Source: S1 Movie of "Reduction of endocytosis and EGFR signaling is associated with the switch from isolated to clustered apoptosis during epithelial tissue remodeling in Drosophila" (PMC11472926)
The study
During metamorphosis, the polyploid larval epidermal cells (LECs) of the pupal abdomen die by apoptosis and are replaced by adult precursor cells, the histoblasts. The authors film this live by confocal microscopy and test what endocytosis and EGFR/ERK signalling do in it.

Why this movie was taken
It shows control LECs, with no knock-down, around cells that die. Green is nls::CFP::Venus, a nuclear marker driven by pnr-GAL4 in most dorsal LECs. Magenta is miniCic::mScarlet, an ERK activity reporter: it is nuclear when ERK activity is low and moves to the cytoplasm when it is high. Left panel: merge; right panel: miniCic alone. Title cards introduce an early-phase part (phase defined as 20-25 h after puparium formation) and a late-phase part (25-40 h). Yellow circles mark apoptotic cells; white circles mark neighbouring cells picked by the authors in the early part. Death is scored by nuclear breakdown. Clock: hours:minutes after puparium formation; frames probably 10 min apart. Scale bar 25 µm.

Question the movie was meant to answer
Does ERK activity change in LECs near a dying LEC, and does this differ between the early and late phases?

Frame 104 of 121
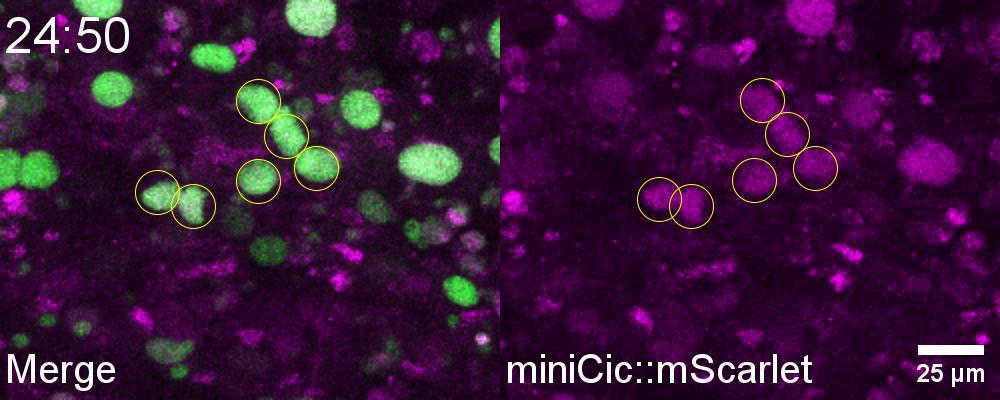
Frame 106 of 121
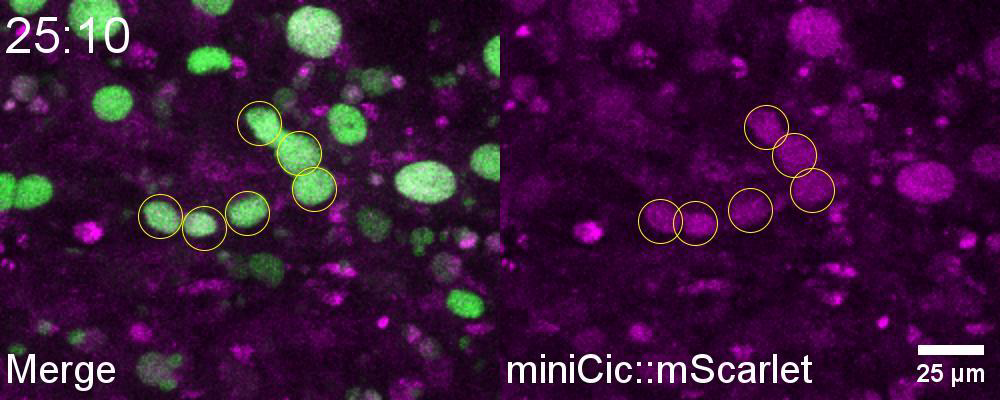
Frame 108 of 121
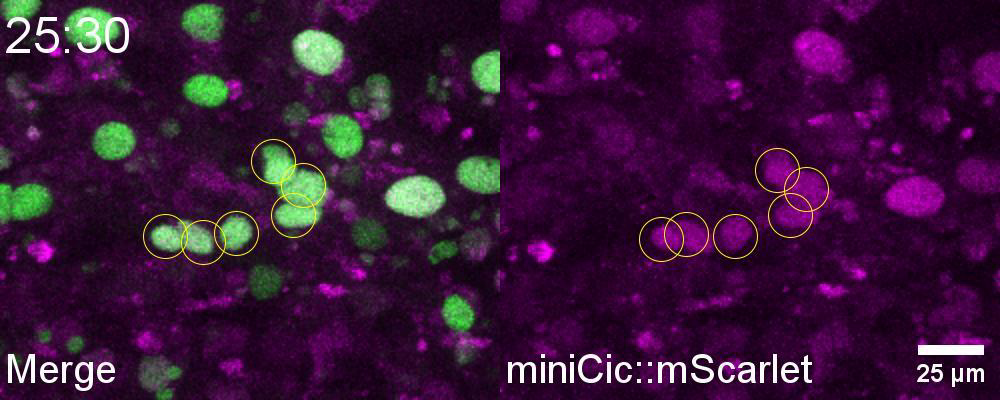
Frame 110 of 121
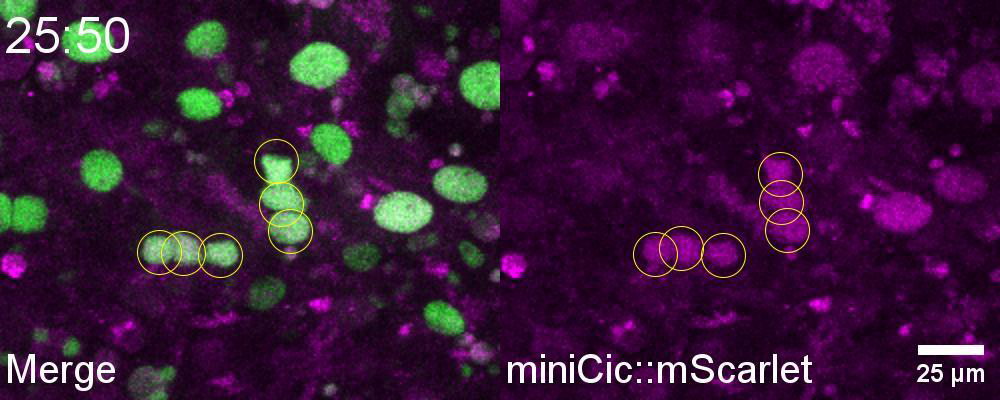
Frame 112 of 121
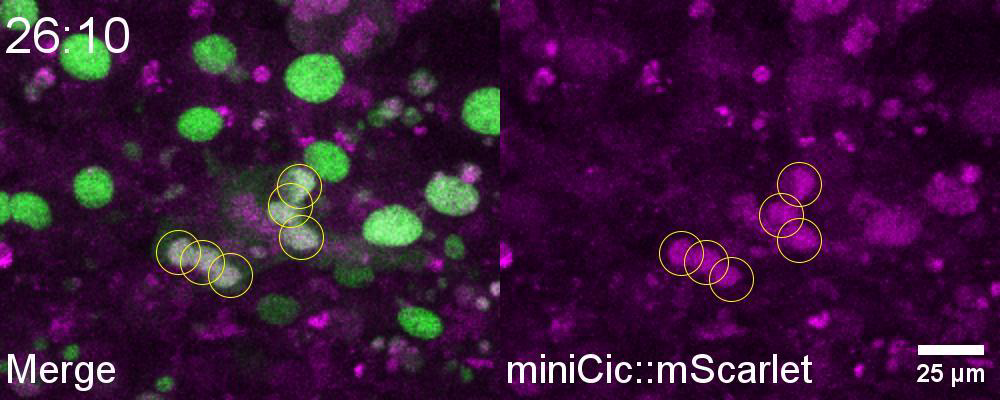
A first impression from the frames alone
Late-phase survivors still run a transient ERK pulse around the cluster. Frames: surrounding LECs lose about half or more of their nuclear miniCic, mostly lowest around 26:00-26:30, with nls::CFP::Venus retained; most regain it by 27:10-27:40. The title card says the transient activity is lost in the late phase. Inference: responsiveness persists at the border of a death event and is absent only among the nuclei that die together, so 'lost pulse' may describe the dying group rather than the developmental phase. A second dying body above the upper LEC could drive part of the response.

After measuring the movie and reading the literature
Some late-phase survivors still pulse ERK beside dying cluster
In the authors' own example of "lost" ERK pulses, 7 of 13 surviving fly skin cells around a group of dying cells still show a clear dip and return of the ERK reporter, against 8 of 13 in the early-phase example, but only one late event could be measured.

What could not be tested comes first: only one late control event is filmed, no late field far from death exists, and distance from the cluster does not significantly predict the response (p = 0.16).

When a larval epidermal cell dies early in metamorphosis, its neighbours briefly raise ERK activity, seen as miniCic leaving and re-entering their nuclei. The paper says this pulse becomes scarce in the late phase, and that cells then die in groups. The late half of S1 Movie is its example: six circled cells die together around 26:40.

Some survivors in that example do pulse. Under one rule, a fall and return of at least 40% and 8 grey units, 7 of 13 late nuclei pass, against 8 of 13 in the early part (one unreliable) and 1 of 20 in S4, where nothing dies. Two of the late seven were merged in early frames, so 6 of 12 is the cautious count. Minima fall mostly between 25:50 and 26:40. The nuclear marker changes far less than the reporter, so this is not focus or leakage. The late dips are smaller than the early ones, median 15 against 22 units, and six cells fail the rule.

Four of four trackable dying nuclei do the opposite and rise. That is ordinary: dying cells rise in the early phase too, so it does not explain a switch between phases.

In the shiTS sequence, also titled as a loss of the pulse, 5 of 15 survivors pass. The few usable EGFR RNAi traces show no dip, but tracking there was poor. EGFR dependence in late cells is thus untested.

Fig 4B is this same event, its dimming neighbours unarrowed. Fig 4J scores only 50 to 20 minutes before death. That window gives 0.041 late and 0.074 early here, and just 0.039 for the late cells that do dip. It misses these pulses, yet it preserves the authors' direction. Fig 4G shows a shallow late trough and rise, as unsynchronised pulses, or a few weak ones, would give. The Discussion concedes a "continuous presence of ERK pulses".

A second death at the top edge and the 25-hour boundary leave the trigger and the phase open. 

Verdict: the dips are real and shared by about half of the measured survivors. That they answer this cluster is inferred. That late clusters in general keep the pulse is untested. ERK pulses around dying cells are known elsewhere; what is new is a count that qualifies one published example. Realigning the authors' deposited late traces to each cell's own minimum would settle it.

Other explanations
1. Response to other deaths nearby (about 45%, may add to the cluster's effect). For: a dying body about 23 um from the large upper nucleus, debris at right, no distance gradient. Against: the left cell and left pair, 115-149 um from that body, dip too.

2. Fluctuation unrelated to this death (about 25%). For: no significant gradient; a dip far out at lower right (67 um). Against: 1 of 20 in S4; rhg RNAi flattens fluctuations in the paper. S4 is a different stage and marker, so not a matched late control.

3. Transitional stage (about 35%, compatible with the observation): 24:40-26:40 is at the boundary, and pulses might vanish later.

4. A real but weakened late pulse, as the paper says "to a lesser extent" (about 45%, compatible): late dips are smaller.

5. Focus, bleaching or display scaling (under 5%). Against: steady marker and panel means, recovery, opposite trends in the same frames.

6. ERK-independent movement of miniCic in stretched neighbours (about 10%); only weak EGFR RNAi evidence against.

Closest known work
Nearest, opened: PMC11472926, the source. Same cells, reporter and event; it concludes the late pulse is scarce or lost. Left as new: the per-cell count that 7 of 13 survivors in its own example dip and return.

Opened: PMC9499537, ERK waves from apoptotic cells in human colon monolayers. Same kind of response; no early/late change or clustered death in the passages read.

Abstract only: PMC11308913, apoptosis-induced ERK waves in MCF10A; PMC8590049, dying cells release FGF2 and protect neighbours through ERK; PMC10108703, EGFR protects fly embryo epithelia. The paper's ref 30 on the pupal thorax was not found in the open search.

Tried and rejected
Focus, marker loss, bleaching: rejected. Gradient from the cluster or the top death: not significant for depth (p 0.16, 0.44) or timing (p 0.34). "Top death only": does not fit the left cells. "About as strong as early": dropped, since late dips are smaller. "Absence of pulse is special to late dying cells": dropped after S2 Fig. A backward EGFR RNAi track failed; the forward one gave few clean traces, with swaps at the left edge. S3 is weak support because of near-zero signals. My earlier statement that every marker trace stayed within 6% was true only of the pooled mean and is corrected.

